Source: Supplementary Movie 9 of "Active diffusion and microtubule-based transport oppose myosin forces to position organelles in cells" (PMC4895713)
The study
The authors film peroxisomes and lipid droplets in hyphae of the fungus Ustilago maydis, and peroxisomes in mammalian COS-7 cells. They use cytoskeletal drugs, mutants, particle tracking and a mathematical model to ask what determines where these organelles lie and how they move.

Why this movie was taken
It is part of the basic description of peroxisomes in COS-7 cells. The cells stably express GFP-SKL, a fluorescent peroxisome marker, and were kept at 37 °C; no drug is named for this movie. It is a single panel with inverted contrast, so GFP signal is dark on a pale background. In the first frame a thin black line is drawn around the cell (presumably its edge) and a blue outline is labelled Nucleus. Red circles added by the authors mark some peroxisomes, and differ between frames. There are 100 frames, about 0.15 s apart; the printed clock runs from 0 to 14.868, read as seconds. The scale bar is labelled 10, presumably µm.

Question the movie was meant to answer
How do individual peroxisomes in a COS-7 cell behave over a period of seconds?

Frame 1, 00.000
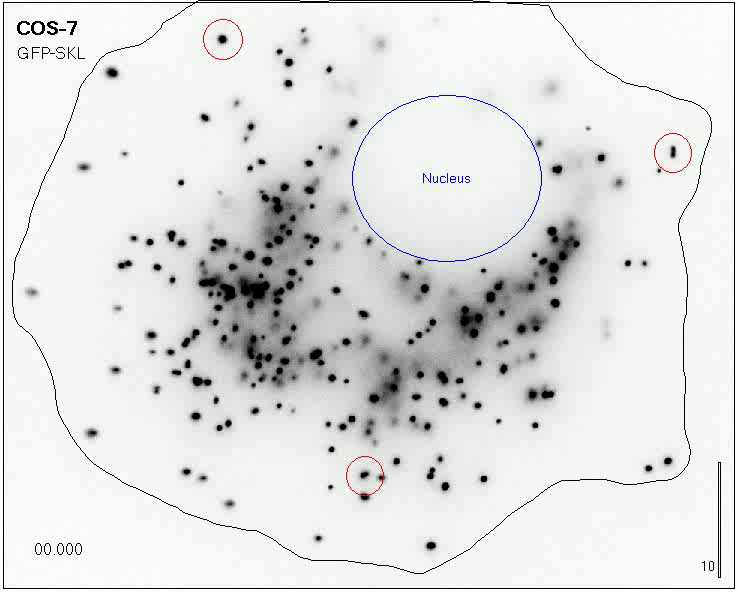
This COS-7 cell carries its peroxisomes as a few hundred separate organelles, which in mammalian cells oxidise fatty acids and handle hydrogen peroxide. The GFP ends in SKL, the signal that the receptor PEX5 recognises to import proteins into the peroxisome matrix, so each compact spot marks an import-competent peroxisome, or several too close to resolve. In other work on mammalian cells, most peroxisomes jiggle locally at any moment, while a minority make long runs along microtubules, driven by kinesin and dynein. The movie asks how individual peroxisomes here divide their time between such behaviours over about 15 seconds.

At the start, the peroxisomes are spread unevenly: they crowd in a broad arc beside and below the nucleus, densest to one side, and thin out to scattered single organelles toward the cell edge. The nuclear area is essentially free of them. The haze around the crowded regions is probably out-of-focus peroxisomes in thicker cytoplasm, although some unimported GFP-SKL could contribute. Most are roundish; the circled one near the edge on the nuclear side looks elongated or double, perhaps two touching peroxisomes or one dividing. The circled examples lie in sparse cytoplasm, where single organelles can be followed. One frame cannot show which are moving.

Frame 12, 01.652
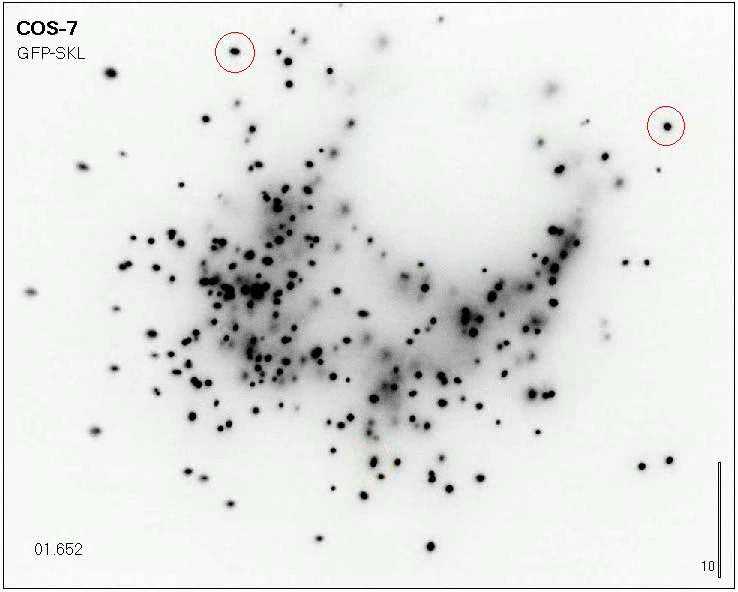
Three peroxisomes make directed runs while nearly all the others only jiggle, so transport here is selective and intermittent. The organelle near the cell edge on the sparse side of the nucleus travels about 2 µm: it covers some 1.5 µm within 0.45 s, waits until about 1.35 s, then moves again in roughly the same direction. The one near the edge on the opposite, more crowded side creeps, then jumps nearly 1 µm inward in the final 0.3 s. The lower one advances about 1.7 µm toward the cell interior by 1.35 s, then slips back about 0.4 µm, as if a motor let go and something elastic recoiled, though a brief pull the other way would look similar.

Such bursts and pauses at micrometres per second fit motors engaging and releasing on microtubules, though neither is labelled. Neighbours shift only by tenths of a micrometre and clusters keep their arrangement, which argues against bulk flow or whole-cell drift. The jiggling probably depends largely on cellular energy: in the paper's companion COS-7 drug movie it persists, somewhat reduced, in nocodazole but nearly stops in the cell given the uncoupler CCCP.

The first runner looks elongated only while it moves, is round whenever it pauses and leaves no partner behind, so its earlier shape was more likely motion during the exposure than division.

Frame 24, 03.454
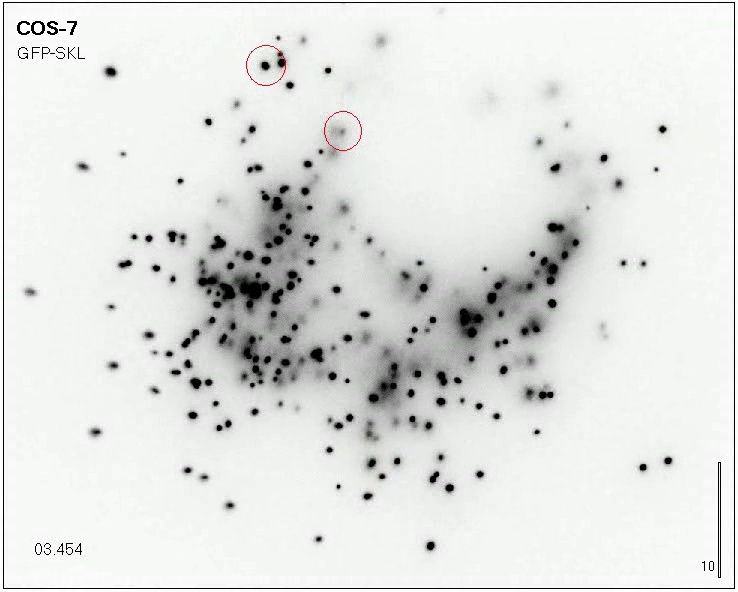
Motor transport passes to different peroxisomes while most of the population stays put. The edge peroxisome on the more crowded side of the nucleus keeps going in bursts: its jump carries on for another 0.9 µm until about 2.1 s, it creeps for roughly 0.75 s, then it covers about 1.4 µm in the last 0.6 s, ending close to two others. The alternation suggests a motor repeatedly losing and regaining its grip along one track. The runner across the nucleus has stopped and shifts only about 0.4 µm, so its earlier run was a brief episode.

A faint peroxisome becomes trackable from about 2.25 s and runs beside the nucleus toward the main cluster, covering nearly 4 µm in 1.2 s. Its nearly constant heading and speed, about 3 µm/s, point to active transport, probably by dynein on a microtubule, though track polarity is not visible. It sharpens briefly, then blurs, so its path probably also changes depth; near the end it lies so close to another blurred peroxisome that its exact position is uncertain. On the other side of the nucleus, a small dim peroxisome wanders about 1.7 µm while flickering in and out of focus, so the marked organelles are not the only ones travelling.

The unchanged cluster pattern again argues against bulk flow.

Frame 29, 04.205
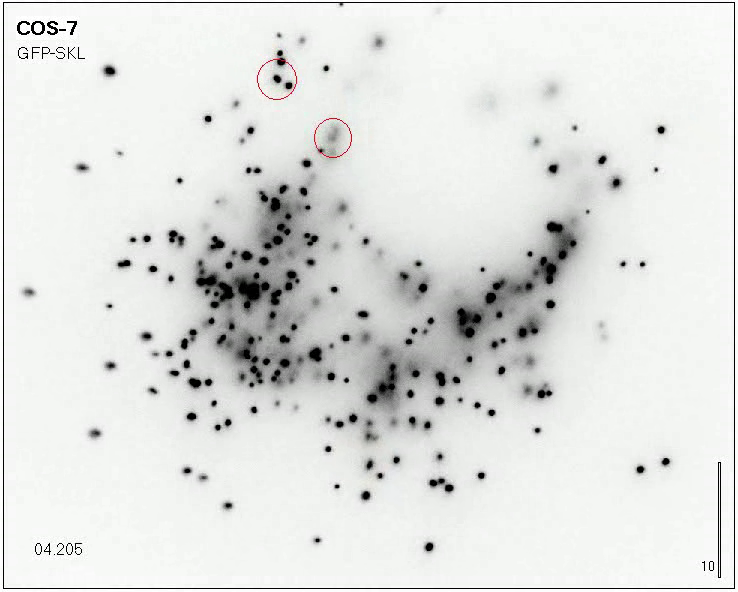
The edge peroxisome keeps running, so its transport has now lasted more than a second. It covers another 1.6 µm at roughly 2 µm/s without an obvious pause, passing between two nearly stationary neighbours. A motor on a track probably carries it; flow would have moved those neighbours too.

The faint peroxisome beside the nucleus slows sharply, its marked position advancing only about 1 µm in 0.75 s. It may have switched to weaker motor engagement or met crowded cytoplasm, but it remains blurred and overlaps other faint signal, so both its speed and identity are uncertain.

In the lower cytoplasm, one of two nearly touching peroxisomes shifts about 0.8 µm in the last 0.45 s, swinging toward a third and widening its gap from its partner only from about 0.5 to 0.8 µm. Both were already distinguishable, so this is relocation rather than evidence of fission. Most others move only tenths of a micrometre, part of which is a small drift shared across the field, and the clusters keep their arrangement.

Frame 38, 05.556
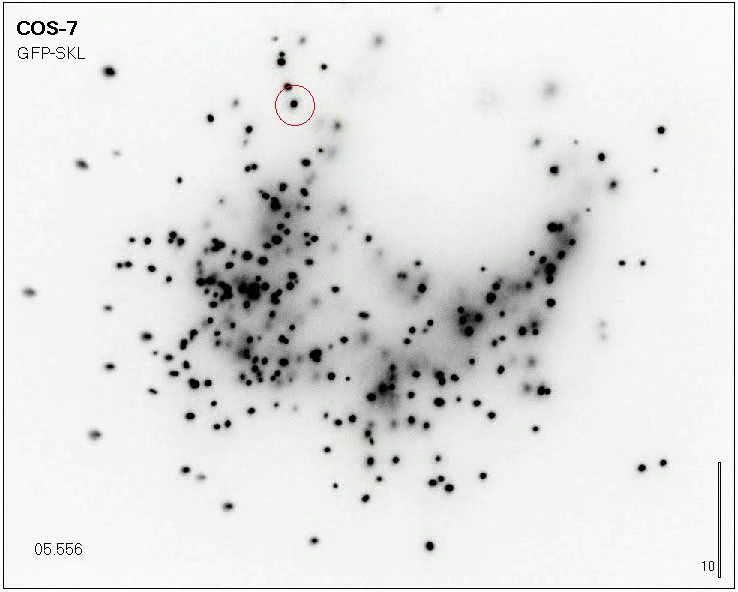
The edge peroxisome's run continues past an obstacle: it closes on a nearly stationary neighbour, skirts it at about 4.65–4.8 s, then clears its other side, covering roughly 2.6 µm at about 2 µm/s overall. Their images merge into a two-lobed shape, but their centres stay at least about 0.4 µm apart, so the two can be told apart throughout. The runner may slow slightly during the pass, but does not stop or drag the neighbour along. The separating pair could resemble fission, yet both organelles were distinct beforehand, so this is a close pass. The motors probably keep their hold on the microtubule, with the neighbour lying beside the track.

The marked faint peroxisome turns back, moving about 1.6 µm away from the main cluster by 4.65 s. It then stalls and fades, probably by leaving focus. If its identity is right amid the overlapping blur, the turn suggests opposing motors or a switch of microtubule. A different peroxisome beside it sharpens almost in place, probably moving in depth. Most others only jiggle, and the clusters persist.

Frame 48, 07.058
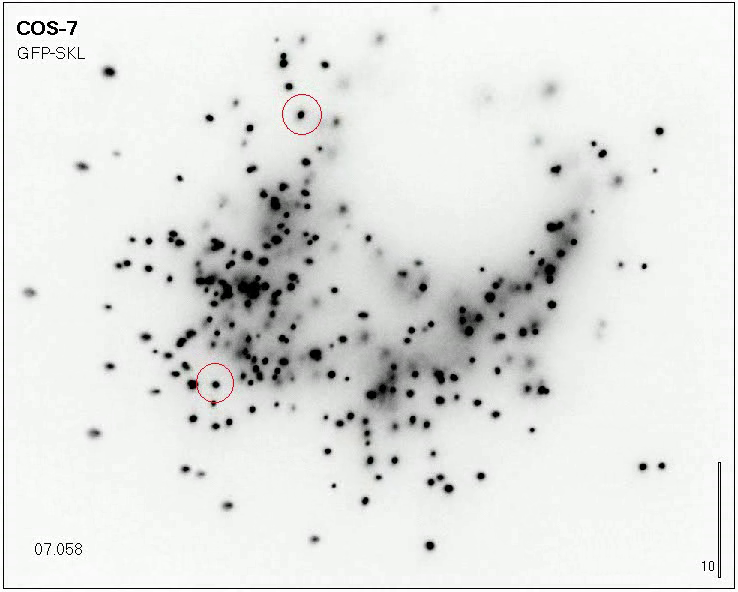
The edge peroxisome shifts from a fast run to a slow, steady creep. It covers only about 1.1 µm in 1.5 s, less than half its earlier speed, yet its small steps keep adding up along much the same heading. The neighbour it passed stays put, and the gap between them widens to about 2.7 µm. Such persistence favours continued motor transport over free diffusion, with the motor probably working against more drag, opposing motors or a transient tether. These frames cannot separate those causes.

At the lower outer margin of the main cluster, another peroxisome leaves its local position after holding still since the start. It moves about 0.7 µm away from an almost stationary neighbour, along the cluster's margin and slightly inward, a little faster at the end. This may be the start of a run, but so short a displacement could still be an active nudge.

Across the nucleus, a small peroxisome travels about 1.5 µm to within about 1 µm of a larger neighbour, most of it in under a second. It can be followed through its changes of focus, so this is real movement, probably motor-driven. Most others only jiggle, so directed transport remains confined to a few organelles.

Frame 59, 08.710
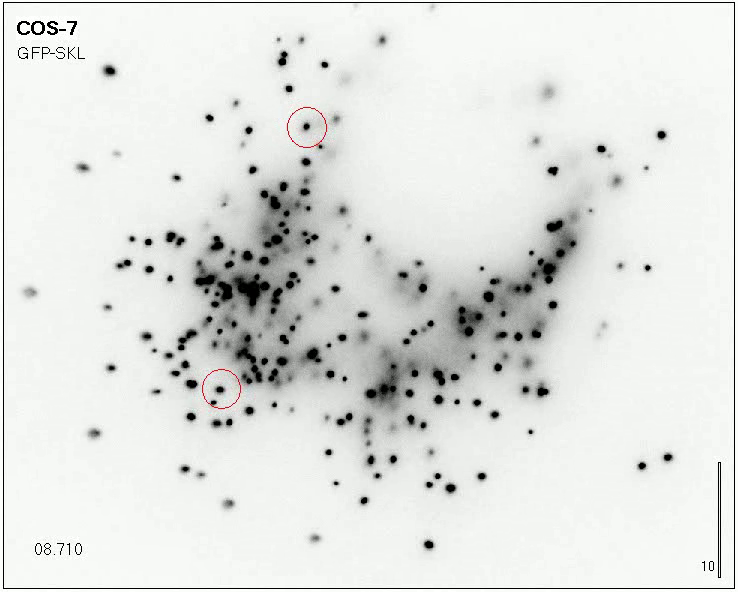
Directed transport weakens in this interval, with even the marked movers now slow or stalling. The edge peroxisome keeps creeping along its earlier heading, covering about 1.2 µm at roughly 0.7 µm/s without reversing. That persistence still favours a motor under load over diffusion. The peroxisome at the lower margin of the main cluster advances only about 0.6 µm, nearly all of it by about 7.8 s, then hovers in place. So far it has taken a short advance, not a sustained run.

An encounter between two organelles plays out across the nucleus. The small peroxisome that was approaching its larger neighbour touches it by about 7.7 s, merges with its image until about 8.3 s, then a small, dim spot emerges on the far side, probably the same organelle. The two do not stay joined, so this looks like a transient contact or a close pass rather than fusion.

In the sparse cytoplasm far from the main cluster, one of two neighbours drifts steadily away from about 7.2 s, at roughly 0.5 µm/s, widening their gap from 1.6 to 2.3 µm; both were already separate, so this is not fission. Most of the population still jiggles locally, and the clusters persist.

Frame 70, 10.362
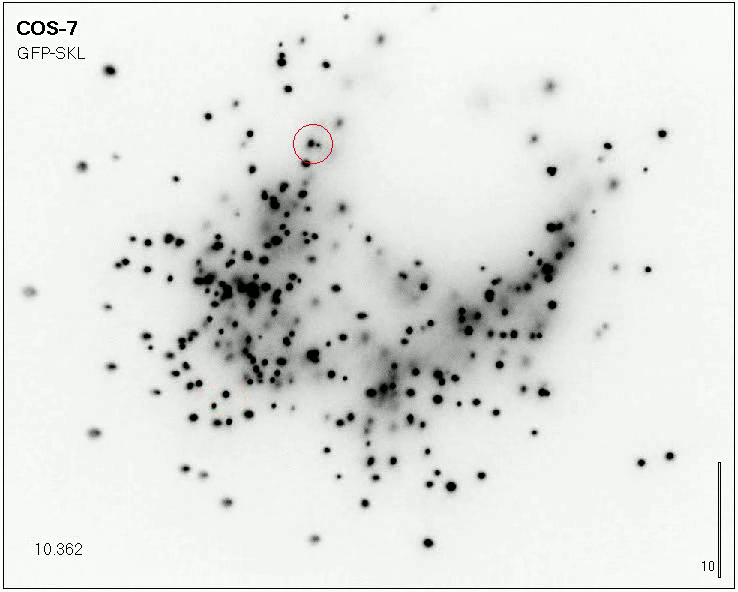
The edge peroxisome remains under sustained, slow transport and even picks up slightly, from about 0.7 to nearly 1 µm/s. It covers roughly 1.5 µm toward the main cluster without a clear pause, and its gap from a small peroxisome that barely moves shrinks from about 2 to 0.6 µm. The approaching organelle does nearly all the closing, as expected if a motor pulls it along its own track rather than if the surrounding cytoplasm carried both. The modest speed-up suggests that whatever slowed it is partly relieved, probably lower drag or less opposing motor force.

The peroxisome at the lower margin of the main cluster hovers until about 9.3 s, then shifts some 0.6 µm along almost the heading of its previous advance. It is now nearly 2 µm from where it started and has not turned back, so stop-and-go transport by a weakly engaged motor explains it better than a random local excursion. Nearby, a large two-lobed spot resolves into two by the end; they were probably overlapping peroxisomes moving apart, but fission cannot be excluded. Across the nucleus, the small peroxisome lingers within about 1 µm of the larger one it met. Most others still jiggle within a persistent pattern.

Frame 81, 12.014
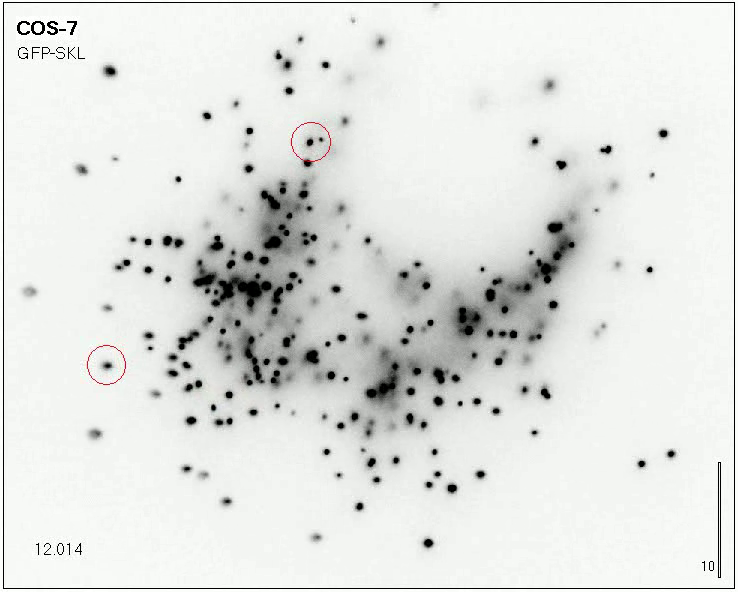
The edge peroxisome's long inward run ends in this interval. It advances another 0.5–0.6 µm toward the main cluster until about 11 s, then backs up by slightly more, so its net displacement is almost zero. A reversal near a stationary neighbour fits opposing motors gaining the upper hand or a crowded track, but recoil on an elastic tether after the motor lets go is equally possible. The small peroxisome beside it also shifts about 0.5 µm in the backward direction, so local cytoplasmic movement may contribute.

At the sparse outer margin, a newly marked peroxisome edges some 0.4 µm outward, too little to establish a motor run. Across the nucleus, a large spot relocates by about 1 µm, and the small peroxisome there returns to its larger neighbour and overlaps it again from about 11.3 s. The peroxisome at the lower margin of the main cluster now stays nearly in place without returning, so its stepwise advance has left it in a new position. Two peroxisomes near the upper edge move apart, but both were already distinct, so this is not evidence of fission. Most others still jiggle locally.

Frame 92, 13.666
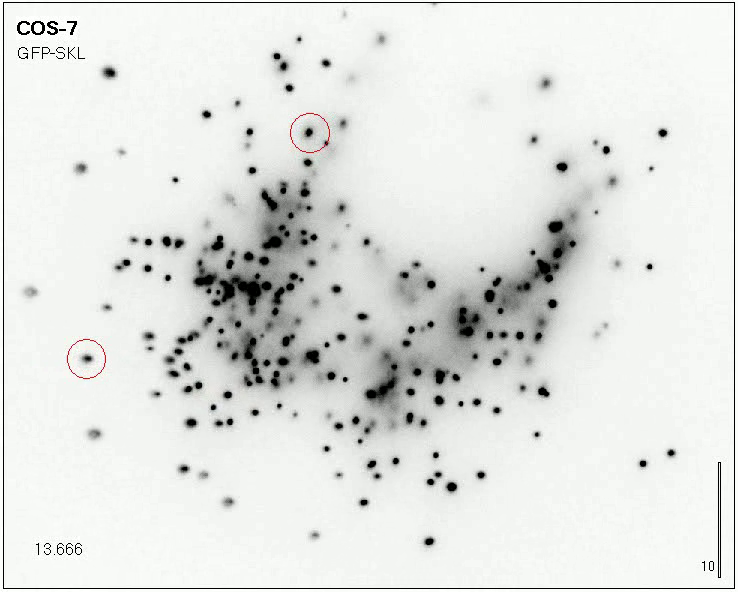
The peroxisome at the sparse outer margin now commits to a run toward the cell edge, so its earlier small shift was probably the run's start. It covers about 1.8 µm in uneven steps, with quicker advances at the beginning and around 13.1–13.4 s and a slower creep of about 0.8 µm/s between them, and blurs briefly as if changing depth. Averaging about 1 µm/s along a consistent outward heading, it probably moves by kinesin on a microtubule, with the load or the number of engaged motors varying.

The edge peroxisome keeps backing away from the main cluster by about 0.9 µm, mostly after 12.6 s. Such sustained retreat favours motor reversal over quick elastic recoil, though slow relaxation of a tether remains possible. Its small neighbour now moves the opposite way, chiefly in the last 0.3 s, widening their gap from about 1.0 to 1.75 µm. These opposed motions weaken the shared cytoplasmic movement suggested earlier, and because both were already distinct, this is not fission.

Across the nucleus, the small peroxisome separates again from its larger neighbour. Nearly all the other peroxisomes still jiggle locally and the cluster pattern persists.

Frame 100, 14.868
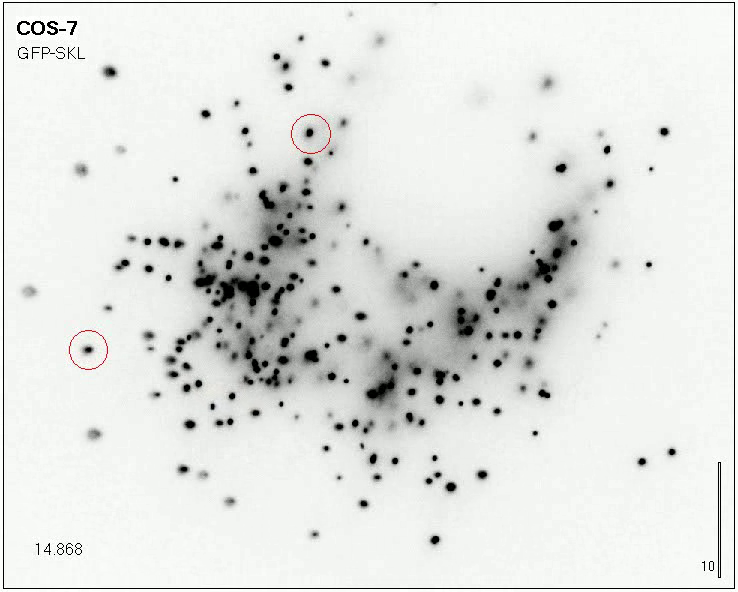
The movie ends with both marked peroxisomes out of fast transport. The edge peroxisome stops retreating and stays within about 0.1-0.2 µm of one place. Either its motors have disengaged or opposing motors are balanced. Because a relaxing tether would also come to rest, my earlier preference for motor reversal is less secure. Its small neighbour keeps moving away, by nearly 1 µm and mostly in the second half, widening their gap from about 1.8 to 2.6 µm. With its partner nearly still, independent movement explains this better than shared flow.

The peroxisome at the sparse outer margin creeps about 0.7 µm at roughly 0.6 µm/s, now more along the margin than outward, so its outward run has probably ended. Weak motor engagement or a bent or different microtubule could explain this.

Most others still jiggle locally, and the clusters persist. Over 15 seconds, individual peroxisomes run, creep, pause and reverse without visibly rearranging the population.

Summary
Most peroxisomes in this COS-7 cell stay near their starting places and jiggle, while motors probably carry a few at a time along microtubules, which are not labelled. GFP-SKL shows separate, import-competent organelles crowded in an arc beside and below the nucleus and sparse toward the edge. Of about 200 that can be followed almost throughout, the typical one shifts only about 0.1 µm in 1.5 s, and fewer than ten range over more than 1.5 µm. Three make short directed runs by 1.65 s. The clearest runner, the edge peroxisome on the crowded side, moves in bursts and pauses, then at about 2 µm/s from about 2.9 s, skirting a nearly stationary neighbour at about 4.7 s. It slows after about 5.6 s, stops advancing near 11 s, backs up and comes to rest by the end, having travelled about 11 µm net. A faint peroxisome beside the nucleus covers nearly 4 µm between 2.25 and 3.45 s, then apparently turns back. One at the lower margin of the main cluster advances stepwise by nearly 2 µm between about 6 and 10.2 s. From about 12 s, a peroxisome at the sparse margin moves outward by about 2 µm. The clusters outlast all of this, so transport over 15 seconds moves individuals without rearranging the population.

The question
Individual peroxisomes mainly jiggle by tenths of a micrometre, and a few switch among running, creeping, pausing and reversing. The movie answers this clearly at a descriptive level: comparing 00.000, 04.205, 07.058 and 12.014 shows one long inward journey against a nearly unchanged population, and 12.014 to 14.868 shows an outward run and a retreat. It answers only partly how behaviour is divided, because the circled organelles were chosen by the authors, crowded peroxisomes overlap, and some leave focus. It does not identify motors or tracks, or separate thermal from active jiggling. The paper's companion COS-7 drug movie helps: jiggling persists, somewhat reduced, with nocodazole or nocodazole plus latrunculin and nearly stops with CCCP, which suggests that it needs cellular energy, though each condition there is a single small field.

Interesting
The edge peroxisome runs fast in sparse cytoplasm and slows well before the main cluster. Crowding, opposing motors or tethers could brake incoming organelles; in fibroblasts, loss of the ER tether protein ACBD5 raises peroxisome movement (PMC5294785). One trajectory makes this tentative; mapping run speed against local peroxisome and ER density, with ER-tether knockdown, would test it.

The same peroxisome passes a nearly stationary neighbour without stopping or dragging it, their centres coming within about 0.4 µm. I am sure of the passage and of which is which, but not whether they touched. Fast volumetric imaging with labelled microtubules would tell whether the neighbour lay off the track.

Across the nucleus, a small peroxisome approaches a larger one, merges with its image at about 7.8–8.3 s, probably emerges on the other side, returns at about 11.3–12.2 s and leaves again. Repeated transient contact is likely, but overlap in depth without contact is possible. Two-colour matrix and membrane markers would show whether anything is exchanged.

Near the end, the edge peroxisome and its small neighbour move in opposite directions, and later one rests while the other travels. Motor activity may therefore be set on each organelle rather than regionally. I am moderately sure the motion is independent, but unsure of the cause. Following many close pairs for correlated motion, with kinesin or dynein acutely inhibited, would test it.

